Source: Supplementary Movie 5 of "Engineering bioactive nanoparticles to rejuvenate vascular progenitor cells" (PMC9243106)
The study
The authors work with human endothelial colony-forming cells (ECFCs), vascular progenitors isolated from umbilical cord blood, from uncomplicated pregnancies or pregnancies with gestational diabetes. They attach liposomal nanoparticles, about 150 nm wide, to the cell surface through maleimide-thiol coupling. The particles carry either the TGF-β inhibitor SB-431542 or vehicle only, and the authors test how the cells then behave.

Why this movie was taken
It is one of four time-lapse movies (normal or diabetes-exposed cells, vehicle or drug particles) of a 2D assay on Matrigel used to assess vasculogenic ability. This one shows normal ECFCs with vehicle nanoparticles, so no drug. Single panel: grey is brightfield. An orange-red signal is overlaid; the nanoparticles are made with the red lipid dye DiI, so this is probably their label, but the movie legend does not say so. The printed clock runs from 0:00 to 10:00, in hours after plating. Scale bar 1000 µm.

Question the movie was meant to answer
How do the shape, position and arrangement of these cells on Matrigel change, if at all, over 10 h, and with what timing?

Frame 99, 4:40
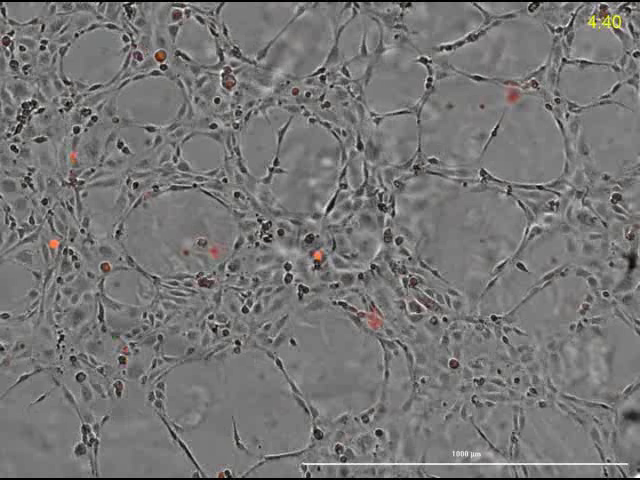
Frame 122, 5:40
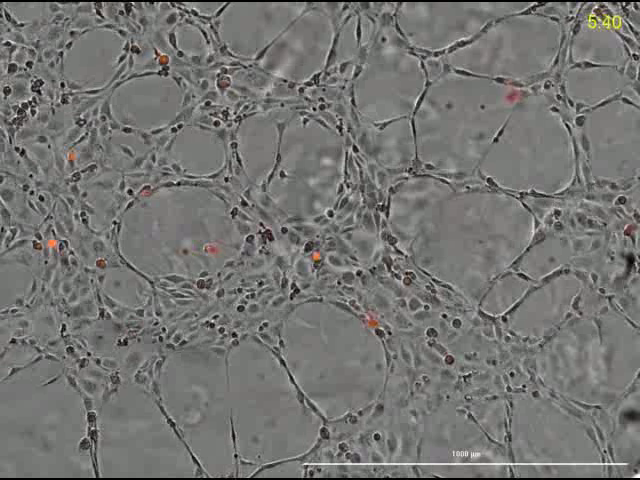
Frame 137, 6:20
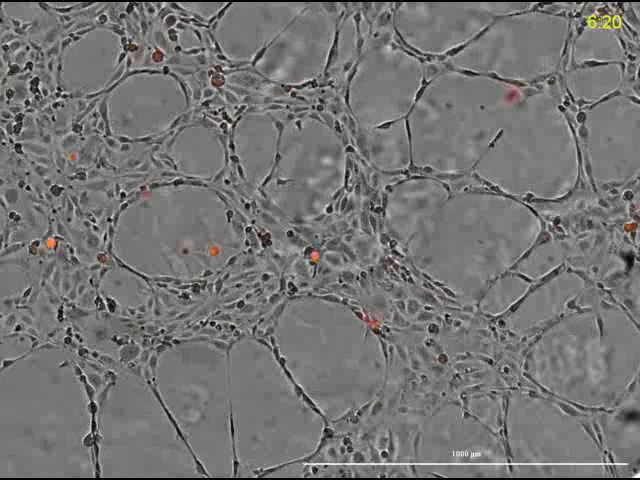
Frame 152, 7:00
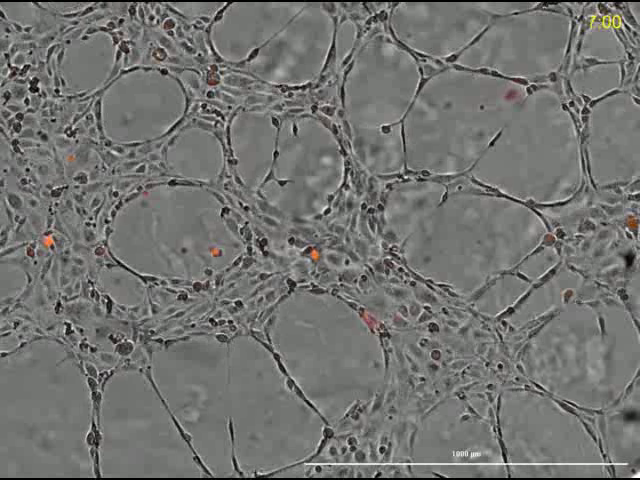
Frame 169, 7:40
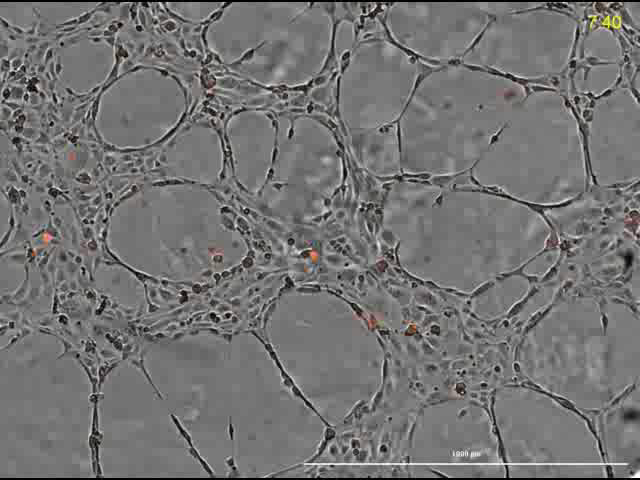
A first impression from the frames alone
A labelled body that looked inert changes shape and lines up with a cord. Frames: this body is a round blurred disc, very roughly 50-60 µm, until about 3:20. From about 4:20 it becomes angular where cord cells reach it, and from about 6:20 it is a ragged streak along the loop border, still so at 10:00. The notes treat such bodies as stationary and outside the cell layer, which does not fit this one. Inference: it may be a heavily loaded cell or clump spreading late, an aggregate smeared by cord cells, or particle material taken up by them. If it is a cell, heavy particle load would delay cord entry rather than prevent it. Compression blurs colour, so only the lasting elongation is strong.

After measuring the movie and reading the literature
Red blob becomes streak along a cell cord
A blurred red blob that looked inert did become a streak along a cord of vessel-forming cells; cells picking up its dye-labelled material is the leading explanation, but cells simply passing over a fixed glow is not excluded.

Endothelial progenitors carrying DiI-labelled liposomes were filmed forming cords on Matrigel. A few large, blurred red bodies lie among them. The first reader noticed that one, below centre, ends as a streak along a cord.

That change is real, in one body. At 0:00 it is a disc of about 66 x 54 µm with no matching brightfield outline; labelled cells overlap its rim. Its aspect ratio stays at 1.1-1.35 until 5:40, then reaches 1.5-2.0, aligned within about 5° of the cord. Frames at the refresh spacing agree: 1.27 early, 1.73 late. The angular look from 4:20 is visible, but measurable elongation begins near 6:00. Serial images of one body make p=0.006 descriptive only.

The cause is untested: there is no raw channel, z-stack or unlabelled recipient cell. After drift correction the red moved only about 10 µm, and it falls without a clear rise as the cord arrives. Cells crossing a fixed glow could give this. The match between red and dark cord structure grows, but it is as strong in an off-cord body.

I followed 12 hand-picked bodies in four movies. In two, label later lies in cells. In Movie 7, red fills an outlined cell by 5:20 and leaves with cord cells, beside a colourless defocused spot. In Movie 6, a disc becomes several red cells. Red in these windows rises about 1.5- and 2-fold while the field stays low, although cells coming into focus could contribute. Two bodies count against pickup: one in Movie 7 fades to a colourless spot before any cord reaches it, and one in Movie 6 makes cells look red only while they cover it. Eight show no clear change of this kind.

I therefore favour pickup of label by cord cells at about 45% for the reported body, ahead of an overlay effect (28%) and cells retaining their own label (17%). A late-spreading overloaded cell is unlikely (4%).

The paper does not report this. Fig. 5 and Supplementary Fig. 8 show brightfield and closed networks. Its transfer control found no significant DiI on recipient cells, but the medium was filtered at 0.2 µm, so deposits and contact were untested. Cells clearing particles from a substrate and DiI moving between cells are known; only the setting is new. It is a caution about label in this assay. Z-stacks with a membrane label, or unlabelled cells plated on deposits, would settle it.

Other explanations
(1) Overlay effect: dark cord cells crossing a static defocused glow, with block-coded colour. For: net shift only 10 µm; block-edged red shapes; high red-dark correlation in the off-cord body; movie 6 (271,184) behaves this way. Against: late alignment survives averaging; in movie 7 the red leaves the site with cells. About 28%.

(2) Cells already on the disc at 0:00 keep their own bright label as they join the cord, while the disc fades by itself. For: such cells are visible here and in movie 7; discs can fade untouched. Against: ordinary cells lose most visible red by 2-3 h; the movie 6 (256,394) disc had only a small labelled dot beside it. About 17%.

(3) Passive smearing of an aggregate by cell traction, without uptake. Not excluded for the main body. About 6%.

(4) One overloaded cell spreading late, the first reader's lead idea. Against: no outline of that size at 0:00. About 4%.

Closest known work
Nearest opened: PMC5691206 (passages): cells at the edge of a spreading monolayer ingest microparticles from the substrate and clear it. Same: moving cells pick up material lying on the substrate. Differs: beads on coated glass, uptake shown by confocal; not a DiI-liposome deposit on Matrigel.

PMC10353338 (opened, passages): reports likely DiI transfer from labelled to unlabelled cells and DiI retention in dead cells and debris. Same: label can part from its carrier. Differs: tumour cells and zebrafish xenografts.

PMC9243106 (source, opened): soluble transfer judged low; contact with deposits not tested.

PMC3188558 (not opened; abstract opening): cells elute loosely bound dye from nanoparticles.

Left as new: only the setting, possible pickup from stray deposits during endothelial cord formation. Searches returned no matching title or opening.

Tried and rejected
Single-image shape was noisy, so it was repeated on averages and on frames at the refresh spacing. Red loss as evidence of transfer: rejected, because the field fades and an untouched disc fades alone. A colourless residue as proof of transfer: rejected for the same reason. Red-dark correlation as a pickup test: not specific. Upper-right body as a second case: it stays off its cord, with a faint red patch in the cord, but shape and angle are too noisy. Automatic angles in movies 6 and 7: the tracker jumps between red objects. Late-spreading single cell: no outline.

